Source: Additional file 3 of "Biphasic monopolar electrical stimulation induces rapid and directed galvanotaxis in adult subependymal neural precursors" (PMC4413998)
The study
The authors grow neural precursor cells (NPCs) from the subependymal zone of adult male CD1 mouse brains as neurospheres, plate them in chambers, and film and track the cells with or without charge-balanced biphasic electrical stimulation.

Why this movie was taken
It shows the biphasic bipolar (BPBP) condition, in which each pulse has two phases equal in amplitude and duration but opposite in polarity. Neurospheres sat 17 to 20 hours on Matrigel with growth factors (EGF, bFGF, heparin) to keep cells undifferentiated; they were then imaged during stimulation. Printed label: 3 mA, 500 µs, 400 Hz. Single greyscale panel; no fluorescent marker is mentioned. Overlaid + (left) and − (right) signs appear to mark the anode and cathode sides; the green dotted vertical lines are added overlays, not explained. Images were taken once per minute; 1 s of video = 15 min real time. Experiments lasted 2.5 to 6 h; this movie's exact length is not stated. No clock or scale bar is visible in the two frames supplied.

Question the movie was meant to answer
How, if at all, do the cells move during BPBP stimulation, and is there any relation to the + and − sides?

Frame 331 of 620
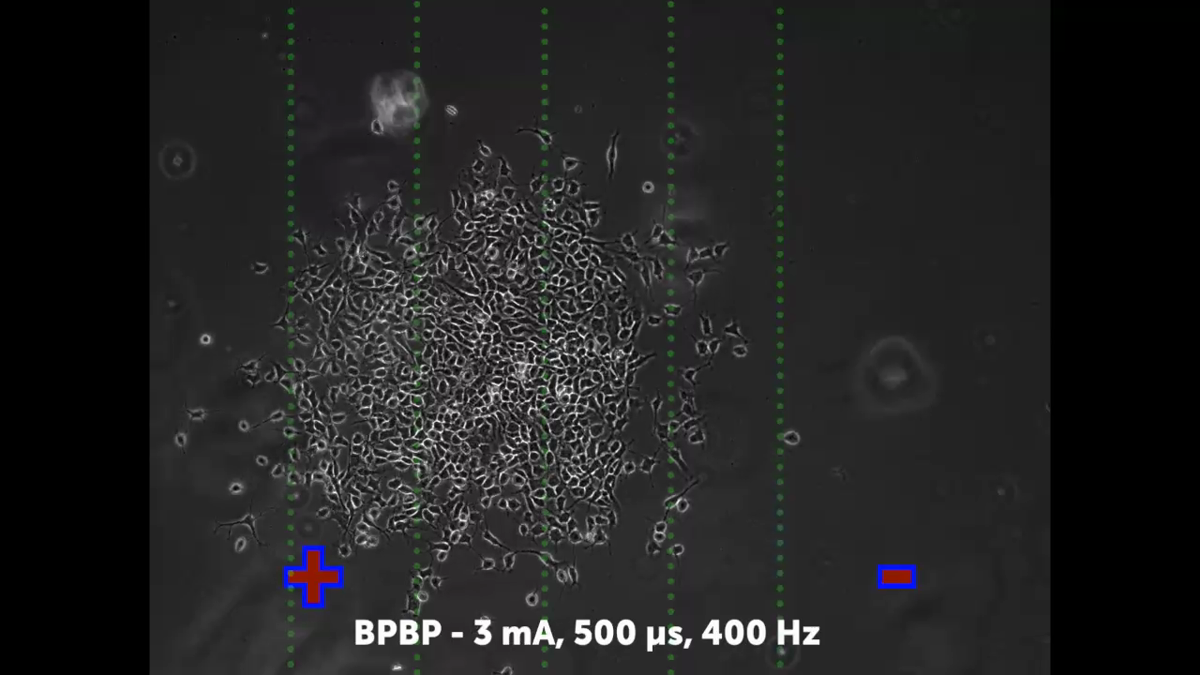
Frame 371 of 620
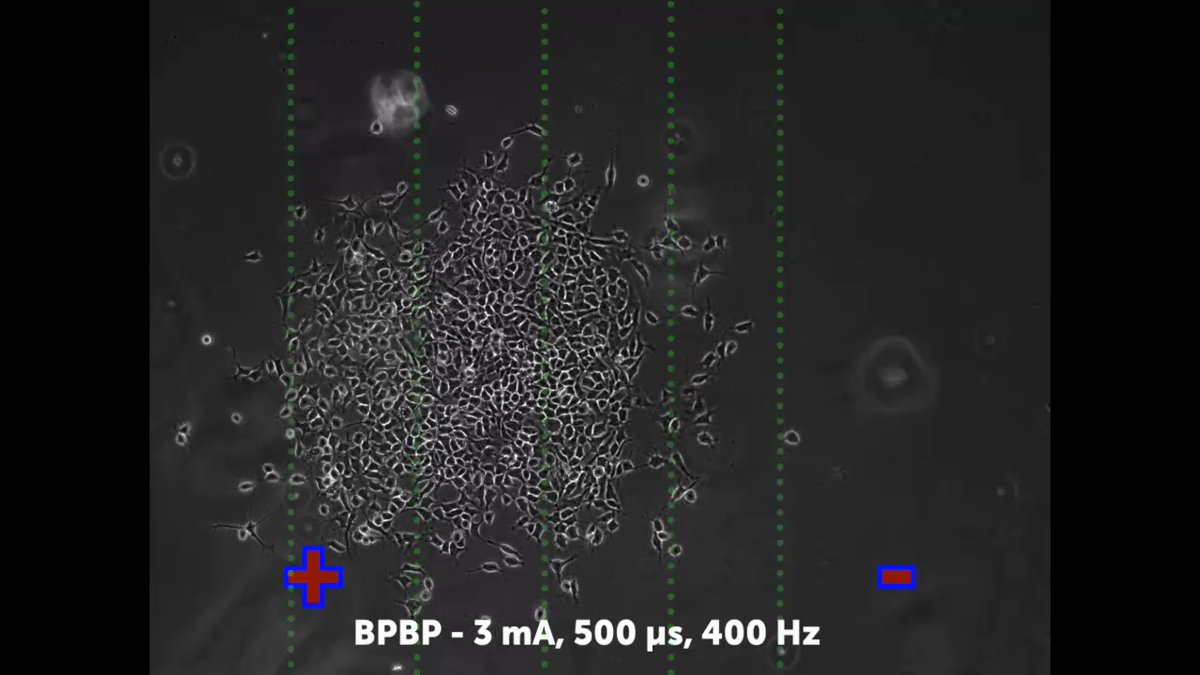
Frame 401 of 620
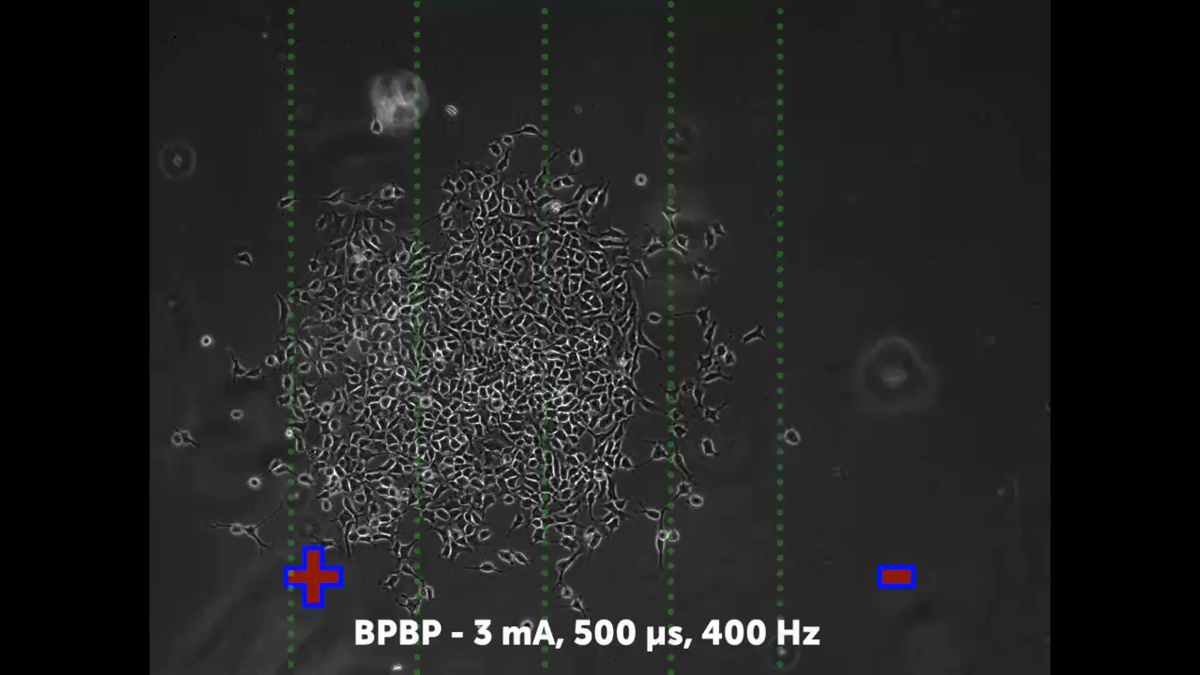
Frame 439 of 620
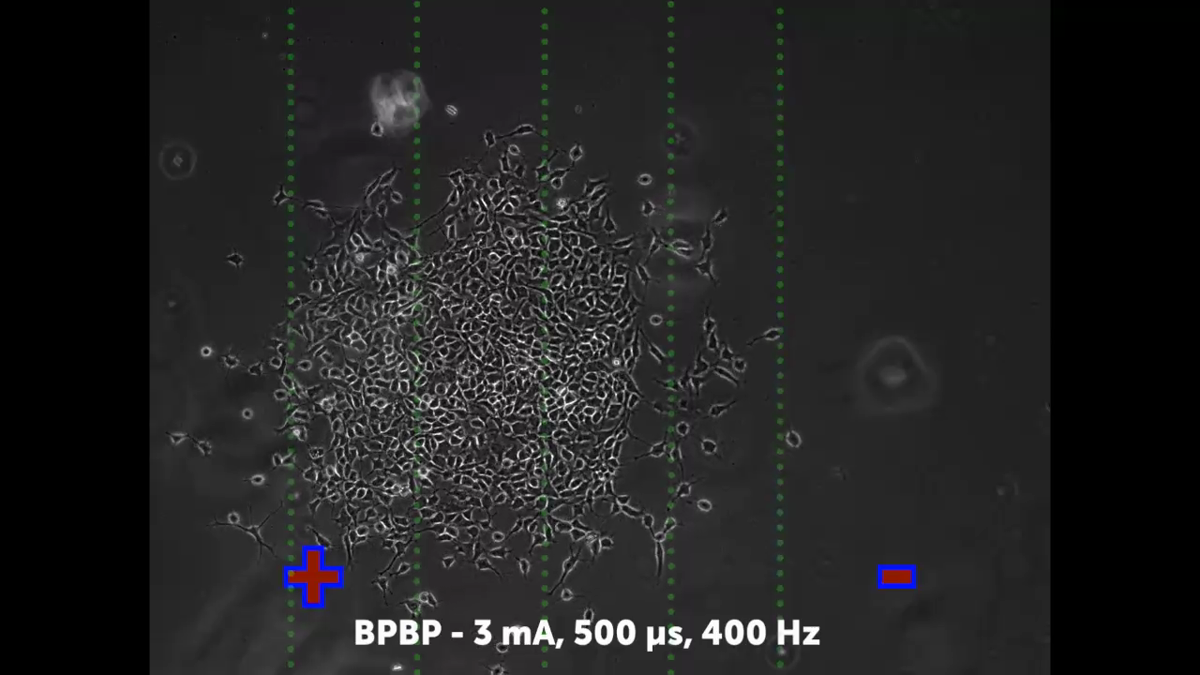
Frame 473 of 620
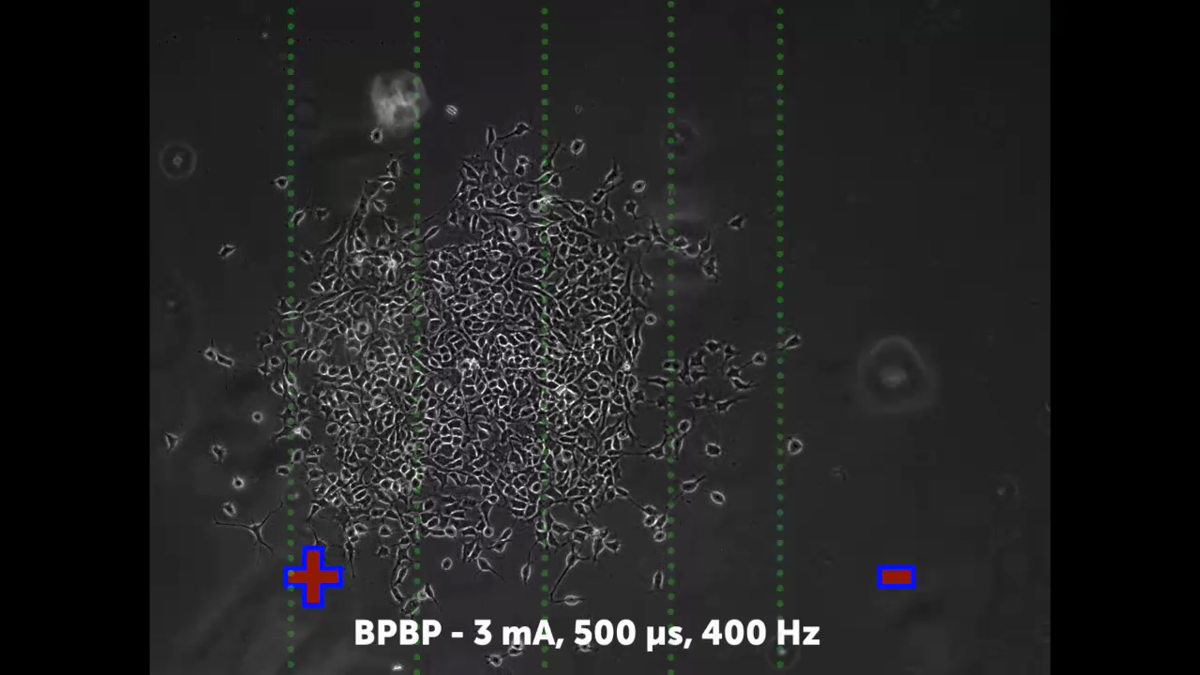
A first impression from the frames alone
Possible alignment to the field axis without steering toward a pole. Seen: many cells on the lateral edges lie long and thin along the boundary, across the line between electrodes, most plainly on the cathode-side edge at frames 318–401 and its upper part at frames 548–619. Several loose cells also travelled across the electrode axis. Established: a symmetric alternating field has no preferred pole but still has an axis, and some cell types align perpendicular to electric fields. Inference: net drift can be zero while cell orientation still responds. The drift analysis would not detect this. Edge cells lying tangentially because of crowding is the simpler explanation.

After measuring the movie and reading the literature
Cells hug colony rim; no field alignment shown
In a symmetric back-and-forth electric field, some brain precursor cells lie along the rim of their colony for a while, but they do so about as often on edges that run along the field as on edges that run across it, so this one movie gives no evidence that the field turns the cells.

Two things speak against a simple dismissal. The unstimulated colony's lateral edges never reach the rim order seen here (0 of 34 samples), and there is no second movie of symmetric stimulation to test a repeat.

The first reader saw thin cells along the lateral edges of a precursor colony and asked whether a symmetric field might set an axis without a direction. Several such cells are visible on the cathode-side rim at frames 309-425. Rim order there reaches 0.12-0.15 in four of nine samples from frame 309 on and is near zero from 541. By 619 the conspicuous upper-right cells point outward.

An effect of the field should follow the electrode axis. Across the movie, tangential order of at least 0.10 appears in 6 of 34 lateral samples and 5 of 34 top or bottom samples, and the bottom-rim cells then lie along the field. The top rim differs: it is not tangential at the key times. The interior shows no across-field order, and 53 loose-cell tracks average +0.12±0.07, slightly along the field. Two of the first reader's three refutation conditions are thus met; the third, the same pattern without stimulation, is not. The 14 unstimulated loose tracks lie somewhat across the axis with no field, which shows how far small samples wander.

The BPMP colony is a lead for the rival. Its interior lies across the field at 9 of 9 times and its anode rim reaches 0.10 in 8 of 17. This is there at the first frame, and part could be the slightly taller image. Its loose cells do not agree (+0.14±0.07). It does not show that symmetric pulses align cells.

Movement gives a different hint. Variance along over across the field is 1.23 [1.00-1.50] for 288 BPBP tracks, 0.87 [0.67-1.13] for 163 unstimulated and 1.64 [1.31-2.01] for 227 BPMP tracks. A less strict version excluded one (1.31 [1.05-1.62]); clustering by track and correcting image aspect removes that. Fig 3E tracks look wider in x.

In the text and figures I opened, the paper reports speed, directedness and tortuosity, not orientation. Perpendicular alignment in fields is known elsewhere; symmetric pulses raise speed without direction in Dictyostelium.

Conclusion: a brief rim pattern in one colony. Boundary packing is the best reading, but is inferred. Perpendicular alignment is not supported for these cells; axial movement stays open at about one in ten.

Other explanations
(a) Perpendicular alignment of cells by the BPBP field. For: cathode rim 4/9 in the window; lateral rim 0/34 unstimulated; negative top T in that window; in BPMP the interior is across the field at 9/9 times and the anode rim at 8/17. Against, in BPBP itself: interior C about 0 to slightly along; 53 loose tracks slightly along; bottom rim along the field 3/9; late upper-right cells outward. BPMP order is already -0.083±0.026 at its first frame and about -0.017 of it could come from a 2.5% taller image (scaling is my estimate). About 8%.
(b) Axial (parallel) bias of movement without polarity. For: x/y 1.23 at lag 40; sector-balanced 1.31 before correction; Fig 3E tracks wider in x. Against: clustered, corrected intervals reach 1 at every lag; one colony; tracks cut off at the bottom of the image. About 10%.
(c) Dotted lines, compression or edge halo. Line columns and the outer 10 px were masked; may explain small offsets but not the visible thin cells. About 7%.

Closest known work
Nearest opened: PMC4413998 (source): same movie; BPBP cells faster and non-directed; orientation not analysed in what I read.
PMC6112078 (opened, passages): Dictyostelium in symmetric bipolar pulses move fastest in random directions; same split of speed and direction; different cell, 5-10 Hz. Cites Pan and Borgens for perpendicular neurons (not opened).
PMC12193095 (opened, passages): states that many galvanotaxing cells align perpendicular to the field; simulates nematic order; not symmetric pulses.
PMC4924866 (opened; only reference-list hits): lists Li 2010 on neurite orientation in charge-balanced biphasic pulses, not retrieved by search.
PMC6978916 (opened; only reference-list hits).
Left as new: nothing established; only an untested hint of axial movement.

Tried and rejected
Dense optical flow returned no output. Late loose-cell cos2 +0.45±0.12 from 27 pooled detections was rejected because the same cells recur; per track it is +0.09±0.08. My earlier statement that no control shows a sustained lateral-edge pattern was wrong: the BPMP anode side does, in 8/17 samples. BPMP across-field order is reported as a lead, not a finding. Division axes were not measured.

